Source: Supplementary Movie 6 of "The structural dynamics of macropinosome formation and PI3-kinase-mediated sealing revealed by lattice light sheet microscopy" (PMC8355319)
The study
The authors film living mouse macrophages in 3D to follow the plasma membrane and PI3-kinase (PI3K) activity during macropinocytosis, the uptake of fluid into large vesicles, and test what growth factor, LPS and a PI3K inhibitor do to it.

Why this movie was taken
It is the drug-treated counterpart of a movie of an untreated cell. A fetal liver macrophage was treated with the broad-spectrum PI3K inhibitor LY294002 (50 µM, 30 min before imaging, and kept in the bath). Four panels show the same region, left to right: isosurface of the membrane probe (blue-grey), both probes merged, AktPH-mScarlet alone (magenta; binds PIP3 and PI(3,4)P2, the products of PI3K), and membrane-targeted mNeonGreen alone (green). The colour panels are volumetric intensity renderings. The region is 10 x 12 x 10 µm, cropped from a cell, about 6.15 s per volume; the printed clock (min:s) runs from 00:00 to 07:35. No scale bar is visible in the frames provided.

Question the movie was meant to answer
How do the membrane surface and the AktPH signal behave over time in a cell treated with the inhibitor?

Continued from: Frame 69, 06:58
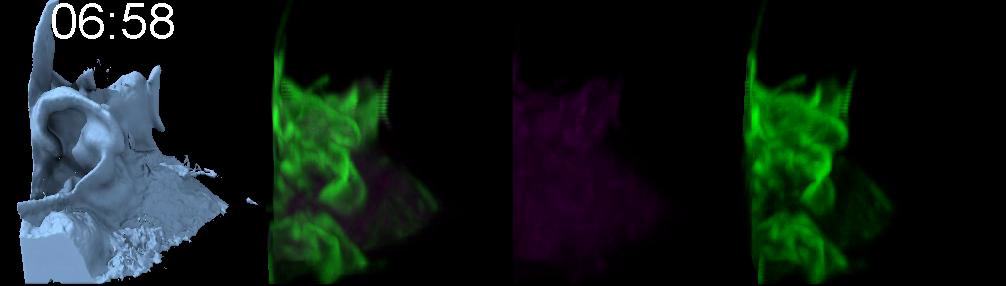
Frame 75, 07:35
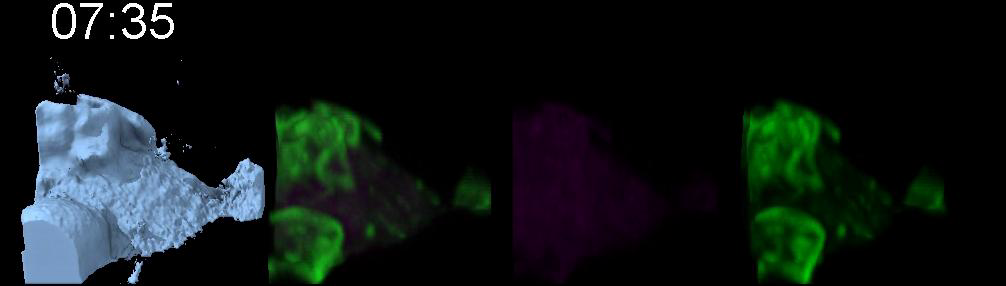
The macrophage closes its new cup over within about 20 seconds, its clearest closure-like sequence under LY294002, then crumples it. The front wall sweeps across the mouth by 07:11, leaving a gap only at the crop edge, and forms a smooth dome by 07:17. The membrane probe outlines an oval, probably fluid-filled space beneath it through 07:23. By 07:29 the dome dents, and by 07:35 folds replace that clear space. It probably leaked or lost actin support; brief sealing cannot be excluded, but no stable macropinosome is evident. The tall process retracts or leaves the region meanwhile.

The low flap's paired ridges round into a second hollow dome, cut by the crop face. A separate ruffle, from this cell or a neighbour, curls in and meets the cell's tip.

AktPH faintly rings the oval space until 07:23, then becomes diffuse. Thus protrusion and cup shaping persist to the end without strong PIP3/PI(3,4)P2 enrichment, while durable macropinosome formation remains undemonstrated.

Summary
Macrophages push actin-driven sheets from the plasma membrane, and some curl into cups that trap fluid. In other work, class I PI3K makes PIP3 in the cup membrane, and LY294002 blocks macropinosome formation but not ruffling or actin assembly (PMC4179697). Under LY294002, this cell likewise kept making sheets and cups but showed no durable macropinosome. A large cup narrowed by 00:30 and held a rounded compartment at 00:43, which shrank through 01:20 and lost its outline by 01:26. A wide cup opened at 01:20 and came apart by 01:44. A hood rose by 02:09 and fell by 02:21. Fresh ridges then grew on exposed cell surface (02:58–03:23) and became a two-lobed dome (03:54) whose surface crumpled by 04:24 around a smaller clear space, then rounded again. New ruffles covered most of the surface by 05:08; another deep hood stood at 05:38 and was a tuft by 06:15. The last cup closed over by 07:17 and crumpled by 07:35. Actin assembly probably powered the growth, but actin is unlabelled, and some abrupt changes may be membrane swinging across the crop edge.

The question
The movie answers partly. The membrane surface stays highly dynamic: sheets rise, curl and fold within seconds from 00:12 to 07:35, with large cups at 01:20 and 05:38 and closure-like doming at 07:11–07:23. AktPH stays mostly diffuse in the cell body, with modest outlines on curled, membrane-rich walls and one clearer ring (00:43–01:07). Its brightest structures stay about 1.5–2.3 times the cell body, against about 2–6 times in the study's untreated counterpart, where a dome that closed near 03:30 persisted as a large compartment to the end. Strong, sustained PIP3/PI(3,4)P2 enrichment is therefore not evident, but residual lipid is not excluded. AktPH in the cell fades by about 60% over the recording, probably from bleaching, which could hide weak enrichment. Whether cups seal remains open. It is one cropped cell, and another of the study's movies shows large ruffles shrinking to small knobs within minutes of adding LY294002, so this much ruffling may reflect recovery during longer treatment or variation between cells.

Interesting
First, cups repeatedly collapse after narrowing or doming (00:55, 01:44, 07:29–07:35). PI3K products may be needed to stabilise or seal cups more than to start them. I am fairly sure of the collapses, but unsure of the cause. Fluid dextran with a washout or quench, in treated and untreated cells, would separate sealed from open cups; class I-selective inhibitors would test specificity.

Second, a small ring carries AktPH at up to twice the cell-body level, with little extra membrane signal (00:49–01:01), contracts by 01:07 and is gone by 01:13. It could be a vesicle or pocket retaining PIP3/PI(3,4)P2. Confidence is low to moderate: later folded walls (05:57–06:40) reach a similar level relative to the faded cell body, but with bright membrane. A lipid-binding-dead AktPH mutant and separate PIP3 and PI(3,4)P2 probes would test this.

Third, ruffling restarts at separate spots on exposed surface (02:58, and again by 04:37) and covers most of it by 05:08, without obvious AktPH enrichment. Actin assembly may ignite locally without high PIP3. I am fairly sure of the scattered starts, less of their mechanism. Imaging F-actin and a Rac activity sensor, with Arp2/3 inhibition, would test it.

